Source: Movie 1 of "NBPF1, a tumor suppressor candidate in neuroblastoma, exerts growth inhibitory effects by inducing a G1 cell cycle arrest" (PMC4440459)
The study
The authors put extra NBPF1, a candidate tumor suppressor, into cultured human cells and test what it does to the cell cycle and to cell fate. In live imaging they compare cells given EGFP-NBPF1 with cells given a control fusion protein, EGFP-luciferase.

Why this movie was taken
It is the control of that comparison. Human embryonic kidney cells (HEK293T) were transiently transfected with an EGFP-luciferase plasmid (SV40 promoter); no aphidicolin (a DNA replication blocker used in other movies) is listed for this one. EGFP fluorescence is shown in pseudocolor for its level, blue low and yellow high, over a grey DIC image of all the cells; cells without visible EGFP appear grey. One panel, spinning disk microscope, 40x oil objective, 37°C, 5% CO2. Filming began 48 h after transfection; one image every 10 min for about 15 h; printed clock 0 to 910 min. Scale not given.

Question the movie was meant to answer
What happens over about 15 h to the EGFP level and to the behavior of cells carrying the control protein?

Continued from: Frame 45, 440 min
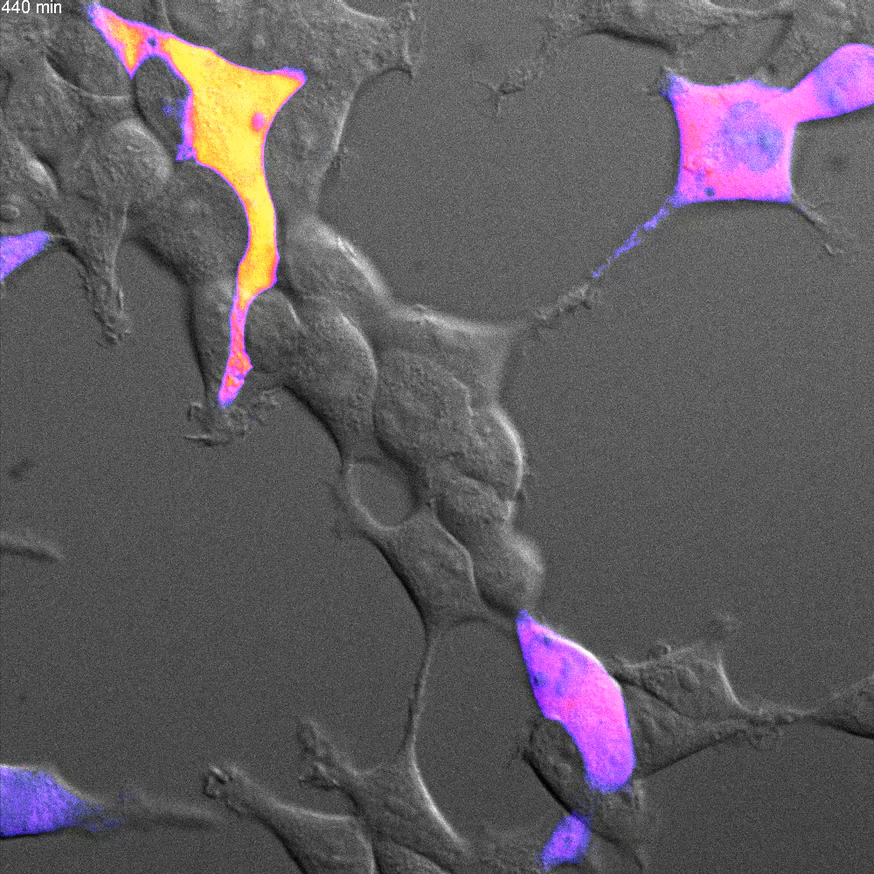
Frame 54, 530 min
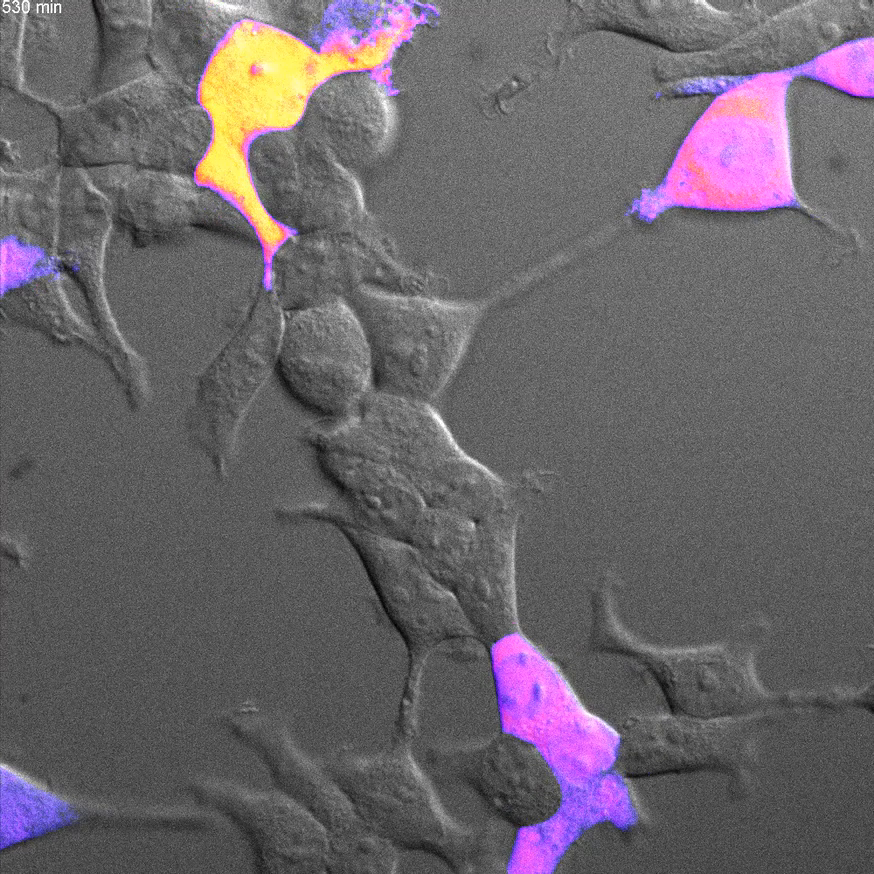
The brightest EGFP-luciferase cell reverses its direction of extension. Its long tail shortens between 440 and 480 min, leaving a small labelled remnant at 460, then a ruffling sheet grows from its opposite side and is broad by 530. Actomyosin probably retracts the old tail while actin assembly builds the new front. An unlabelled neighbor spreads where the tail had been. The fusion stays high, with no sign of division.

The stellate cell withdraws its labelled, island-facing process into a blunt, ruffling corner, but an unlabelled strand still ties that corner to the island. Its cytoplasmic level holds; a small rise at 530 min appears in the other carriers too and comes with brighter transmitted light, so it is not new synthesis. Its nucleus stays clearly outlined and dimmer than the cytoplasm.

The presumed labelled daughters dim by roughly 15% between 440 and 520 min while the stellate cell does not, so bleaching or lamp drift is an unlikely cause. Their detached-looking tip rejoins by 460 min, so a neighbor had probably covered the link. Their dimmer, branched lower part may be a thin foot or second cell.

An unlabelled sphere beside the brightest cell flattens after 500 min, probably after mitosis, but no split is resolved. Two others round by 510 to 530.

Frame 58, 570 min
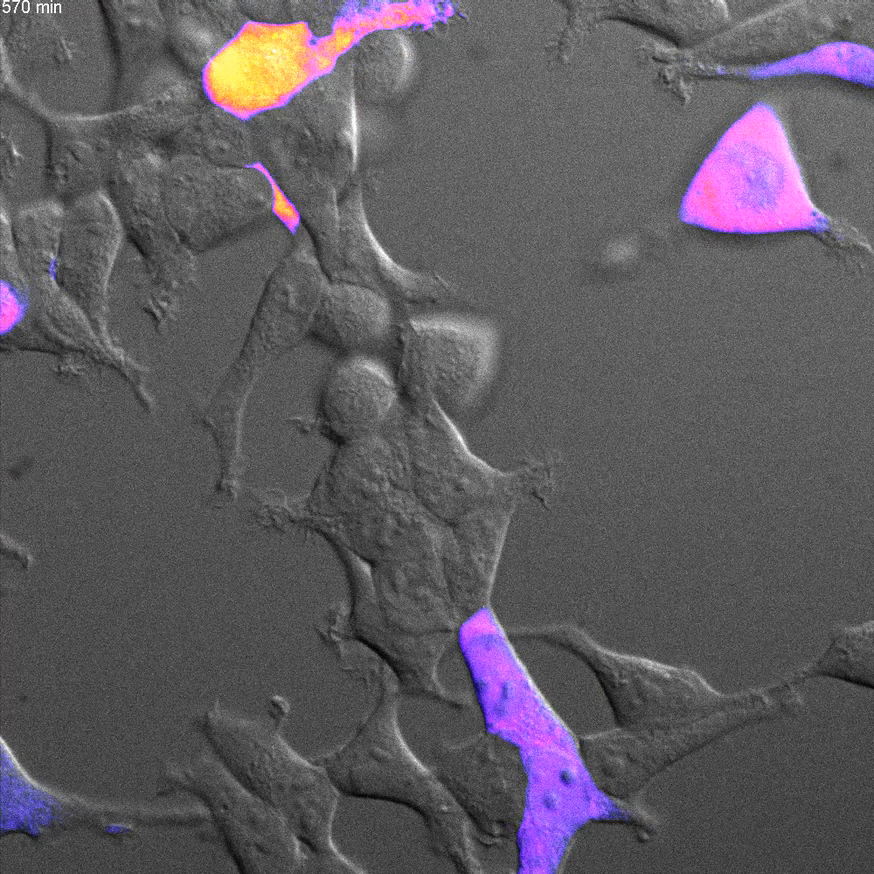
The presumed EGFP-luciferase daughters now read as two cells, strongly favoring division of the original carrier. As they flatten, a continuous boundary separates them from 550 min, and each has its own nuclear region with nucleolus-like spots. They keep dimming together while the stellate cell's cytoplasm does not. Flattening, growth that dilutes the protein, or falling synthesis could each contribute.

Two unlabelled cells divide almost together. The egg-shaped cell becomes a sphere and splits between 550 and 560 min, 30 to 40 min after it rounded. The sphere touching the brightest cell turns lumpy at 560 and is replaced at 570 by a smaller round body with a blurred partner, so it has probably divided too. A third unlabelled cell rises from the substrate and loses the strand that had tied it to the stellate cell, possibly approaching mitosis.

The brightest cell's lower arm necks down and looks severed by 560 min, then its remnant shrinks. Rear retraction against a lingering adhesion probably caused this, but a thin link may be hidden. Its body stays bright.

The stellate cell, released on the strand side, withdraws its blunt corner and parts from its labelled neighbor, leaving an out-of-focus bead where the strand was. Its nucleus stays outlined.

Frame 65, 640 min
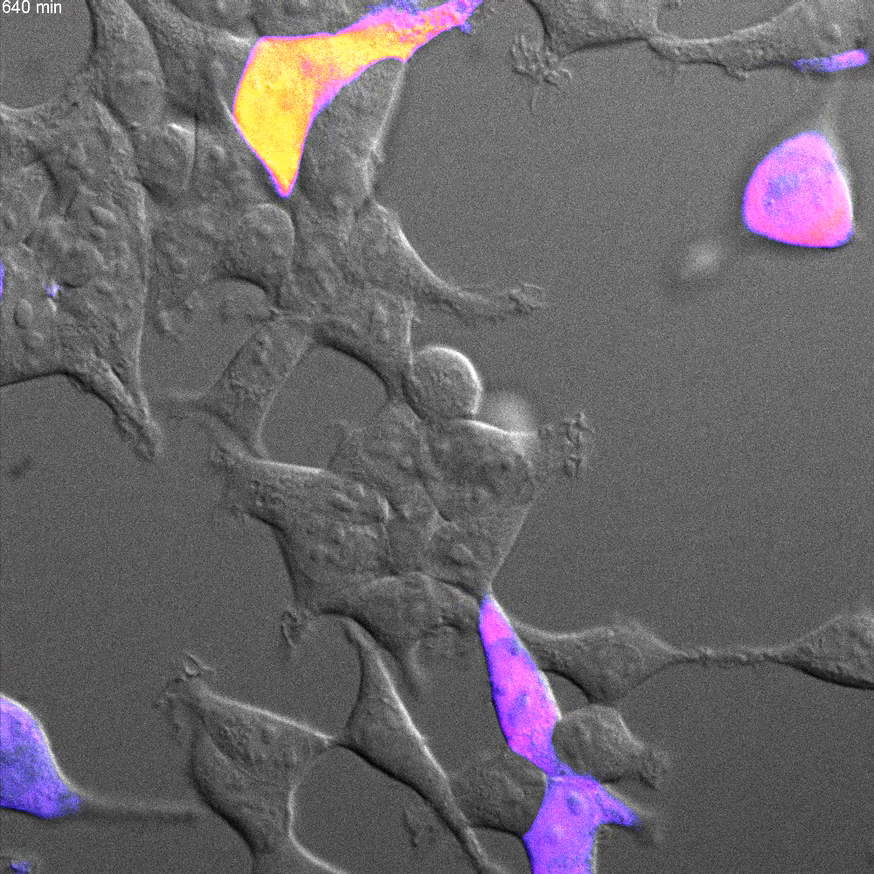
The stellate EGFP-luciferase cell compacts but shows no sign of mitosis. Already free of the strand that joined it to the island, it withdraws its corners and becomes more compact by 640 min, leaving a thin out-of-focus extension. Its oval nucleus stays outlined, with the fusion inside at roughly half the cytoplasmic level, so the envelope appears intact. The darker bar that crosses it, clear at 630 min, is therefore more likely a fold or nucleolus than a chromosome plate. Loss of traction after the strand broke probably let it shorten. Its fusion level holds.

The unlabelled cell that had risen off the substrate was indeed approaching mitosis: it rounds by 580 to 600 min and is replaced by 620 by two bodies, one out of focus. The daughters born at 550 to 560 have flattened back into the island.

The presumed labelled daughters now meet only at a narrow waist, further supporting two cells, and their fusion levels stay broadly similar, the lower one slightly dimmer. The brightest cell loses its severed remnant, sends a tapered front back toward that site and widens its neck, staying bright without dividing.

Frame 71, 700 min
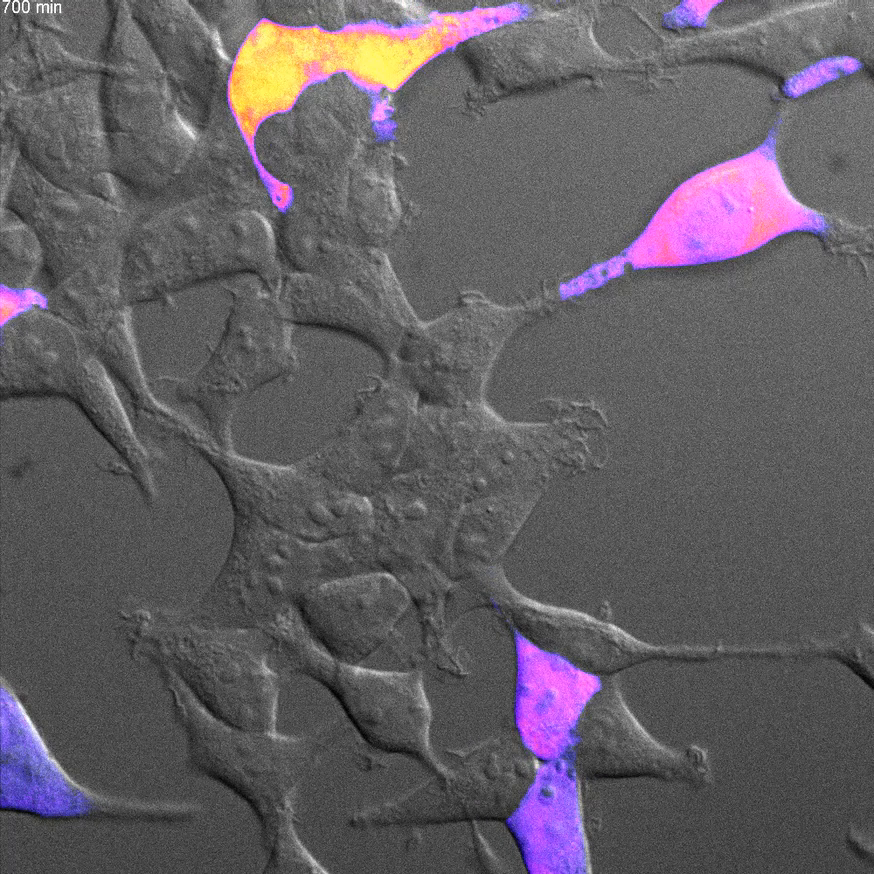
The stellate EGFP-luciferase cell re-spreads toward the island, so its compaction was a pause between protrusions. An unlabelled, out-of-focus strand links it to the island again by 660 min. The cell then elongates along this line and sends out a thin process containing fusion-excluding compartments, probably pulled or guided by adhesion to the strand. Its nucleus stays intact and oval, now holding close to half the cytoplasmic fusion level. A small rise in signal at 690 to 700 min occurs in every carrier, so it does not show new expression in this cell.

The round unlabelled body at the strand's island end flattens by 660 to 670 min, consistent with a daughter returning to interphase.

The brightest cell shifts cytoplasm into its upper arm while its tapered front thins into a knobbed tail, another reversal of polarity without division. The upper presumed daughter withdraws its long tip from the island and shortens. Its narrow waist with its sister persists, still favoring two cells.

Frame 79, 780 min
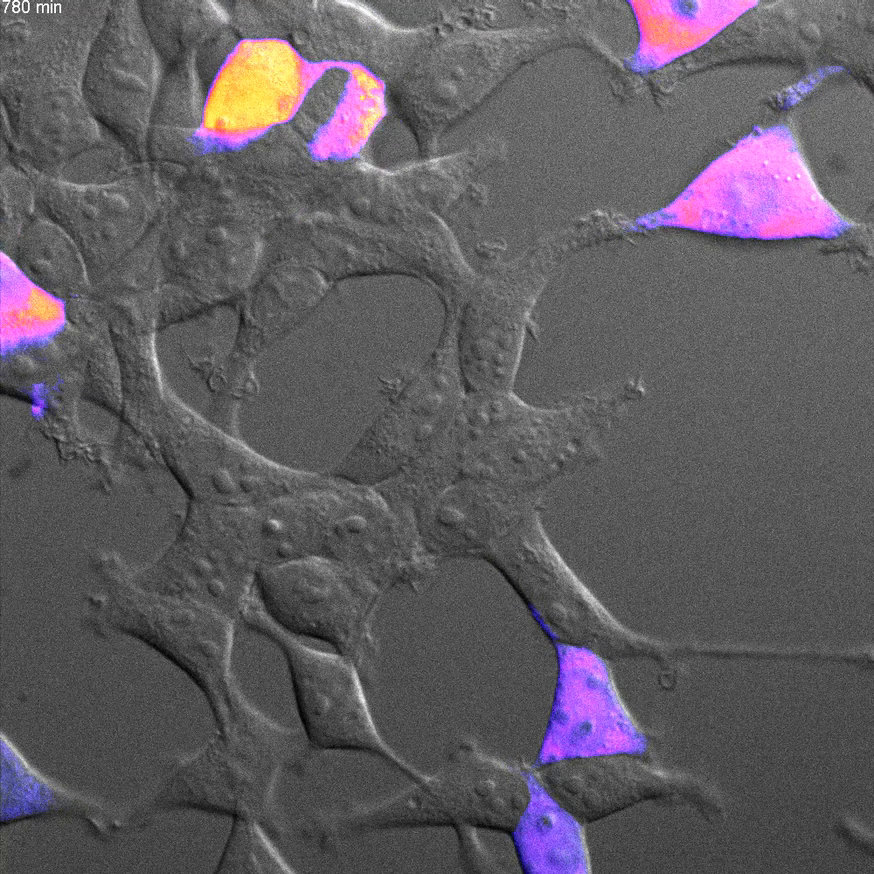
The presumed EGFP-luciferase daughters now part: their waist thins at 710 min, a gap opens by 730, and unlabelled neighbors then meet between them. Each keeps its own nucleolus-like spots, making division of the original carrier very likely. Both are dim, and the lower one reads about a quarter dimmer than its sister, which could come from a flatter shape or a smaller plasmid share. The upper one keeps a thin process along an unlabelled neighbor, so it is still interphase-like and motile.

The brightest cell withdraws its knobbed tail by 710 min, leaving a small remnant, and gathers most cytoplasm into a compact body while its arm hooks around an unlabelled region, joined by a thin bridge. The body stays bright; the arm's lower signal probably reflects thinness. Compaction could precede mitosis, but a spreading foot from 770 min argues against rounding.

The stellate cell shortens its strand-directed process and broadens into a triangle with an intact nucleus about half as bright as its cytoplasm. Another carrier reaches view at the island's far side and brightens as more of its body enters; this is arrival, not induction. No unlabelled division is resolved.

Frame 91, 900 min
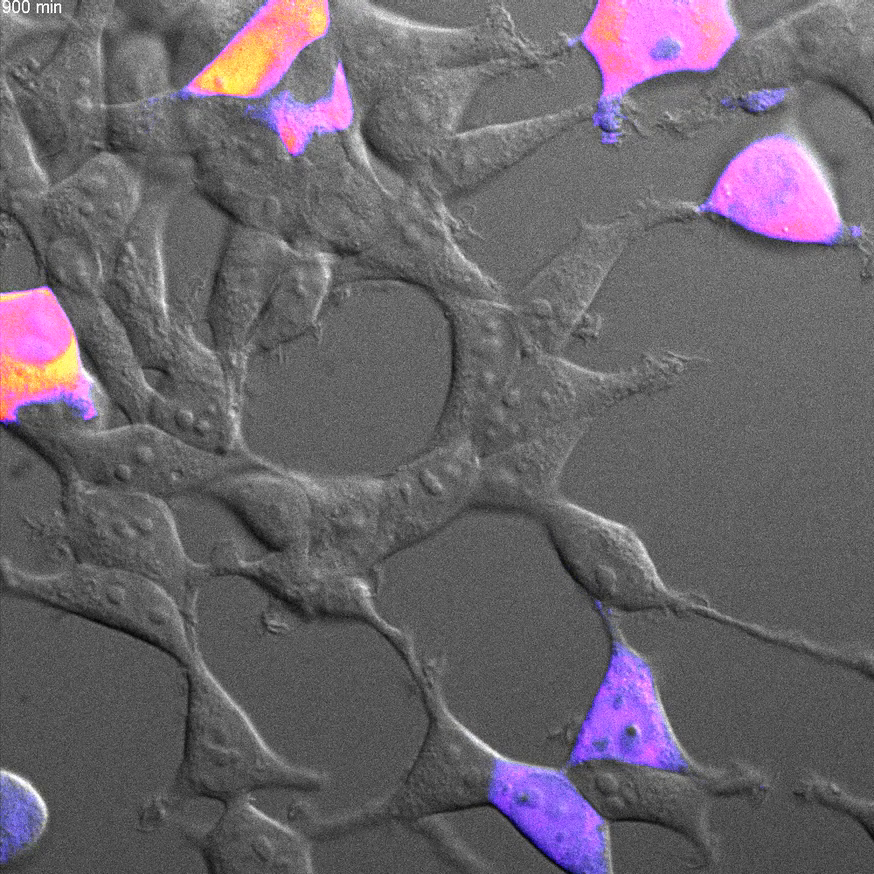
The EGFP-luciferase cells stay alive and motile near the end of the recording, but their levels have diverged. The stellate cell's cytoplasm is essentially unchanged over 15 h, so there synthesis roughly balances loss. The brightest cell has slipped modestly. The presumed daughters are down to about half of their level at 370 min, so loss plus dilution outpaces synthesis in them.

The presumed daughters regain corner contact by 820 min but remain distinct cells with persistent nucleolus-like spots, the lower still a little dimmer. The upper one's thin process stays attached as its unlabelled neighbor shifts, probably under adhesive tension.

The brightest body loses its visible bridge to the arm by 800 min and elongates. The arm shrinks, then from 860 spreads a thin sheet back that nearly touches the body at 890. It may be a cytoplasmic fragment, a separate cell, or an arm with a hidden bridge.

The stellate cell becomes domed by 900 min with its nucleus intact, so this is not mitotic entry. A dim carrier only partly in view loses its corner abruptly after 890 min, perhaps from mitotic rounding or simple retraction. Unlabelled cells merge small gaps into a larger arc-edged opening, as expected when they pull on one another.

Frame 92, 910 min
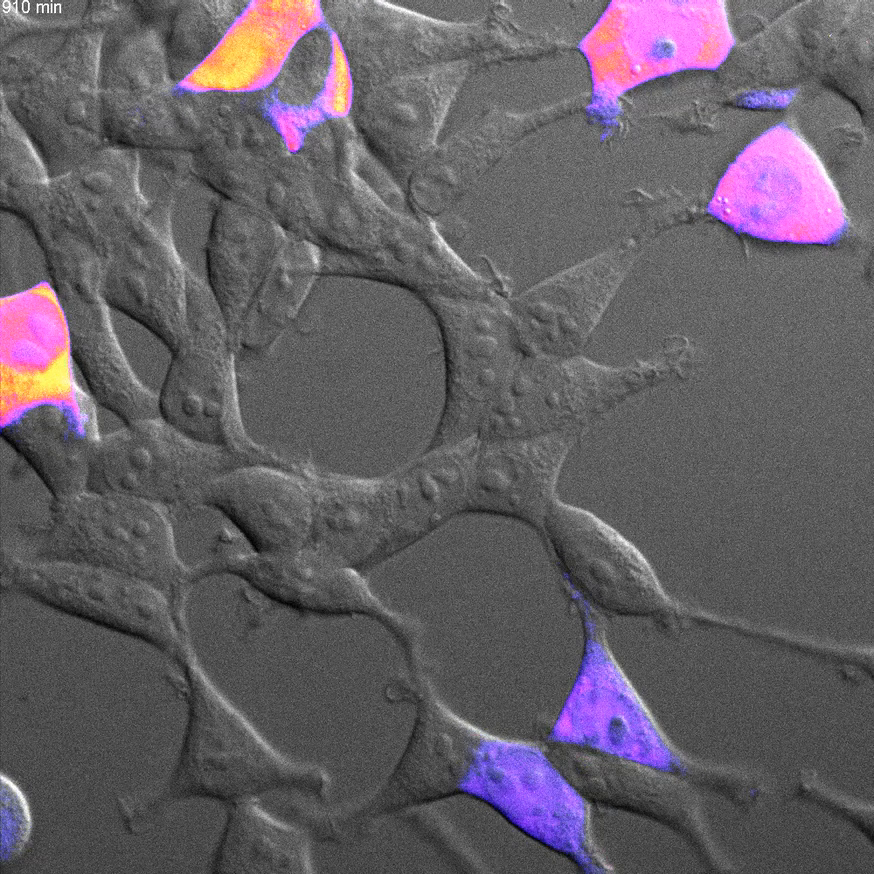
The brightest EGFP-luciferase cell probably still owns its arm: body and arm again meet, forming a labelled ring around an unlabelled oval, likely part of a wrapped neighbor. The arm's signal rises within 10 min, faster than new synthesis would readily explain, and a similar brief rise came and went around 870 min, so the arm probably thickened or cytoplasm moved within it. Contact with a separate bright cell or a fragment remains possible.

The stellate cell shows a clear, oval nucleus with nucleolus-like spots, still dimmer than the cytoplasm. The presumed daughters keep separate nucleolus-like spots and low fusion levels, and the upper one's process stays anchored along its neighbor. The partly visible carrier remains rounded, but its fate is unknown.

Over the recording, control carriers stay motile and one very probably divides, while their EGFP levels diverge: steady in the stellate cell, modestly lower in the brightest, and clearly lower in the presumed daughters. Luciferase expression and imaging therefore do not abolish division here, though so few carriers cannot establish a rate.

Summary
HEK293T cells live as loose islands whose members crawl, pull on one another and detach to divide. A carrier's EGFP-luciferase level reflects plasmid dose, synthesis, degradation and division. Unlabelled cells divided repeatedly, with splits resolved at 50-60, 200-210, 290-300, 550-560 and 610-620 min and probable ones near 440 and 560-570; those timed from rounding took roughly 30-50 min. They then re-spread, and the islands linked into a network with arc-edged openings.

One carrier rounded by 50 min, showed a plate-like band until 90 and probably divided at 100-110, when its labelled profile shrank abruptly without dimming. Two labelled cells became clearly distinguishable by 550-570 min and separated by 730 min. The brightest carrier reversed polarity repeatedly and showed no division. The stellate carrier, tied to the island by a strand from 340 to about 550 min and again from 660, compacted in between but kept an intact nucleus throughout and did not divide.

Levels diverged: the stellate cell's cytoplasm held, the brightest cell fell modestly, and the presumed daughters dimmed progressively, to about half of their 370-min level by 900.

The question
The movie answers this partly. Control carriers keep visible EGFP for 15 h, but levels diverge. The stellate cell's steadiness argues that bleaching or lamp drift does not explain the daughters' decline. Brief rises shared by all carriers, as at 530 and 690 min, are not expression changes. Carriers stay attached and motile, and none followed in full view dies. One very probably divides (rounding at 50 min, probable split at 100-110, two cells by 570-780), so the control protein does not prevent division. At 910 min a dim, partly visible carrier is rounded, fate unknown. Few carriers, cells entering or leaving view, and pseudocolor display prevent measuring division rate or absolute expression. A comparison with NBPF1 needs its own movie.

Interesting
1. The stellate cell's nucleus holds almost no fusion at 0 min, about a fifth of the cytoplasmic level by 180, a third by 400 and nearly half from about 550, while staying outlined and undivided. Slow leakage of the whole fusion is plausible, since fluorescent tracking found proteins up to 200 kDa crossing nuclear pores given enough time (PMC9437005). Cleavage releasing diffusible EGFP, or out-of-plane cytoplasm, are alternatives. The gradual filling is clear; its cause is not. Confocal z-stacks with a nuclear marker, photobleaching and an anti-GFP blot would separate these.

2. The presumed daughters dim while the nondividing stellate cell does not. Equal partitioning alone should not lower concentration, so plasmid and protein dilution during later growth, reduced transcription or flattening may contribute. The dimming is clear; its cause is uncertain. Volume-corrected EGFP, a constant-level second fluorophore and plasmid counts across tracked lineages would test it.

3. The brightest cell encloses an unlabelled region at 260-300 min, releases it, and forms another ring by 910. This could be transient wrapping of neighbors during crowded migration. Confidence is moderate, since two bright cells could touch. Membrane labels, z-stacks and actin inhibition would test it.

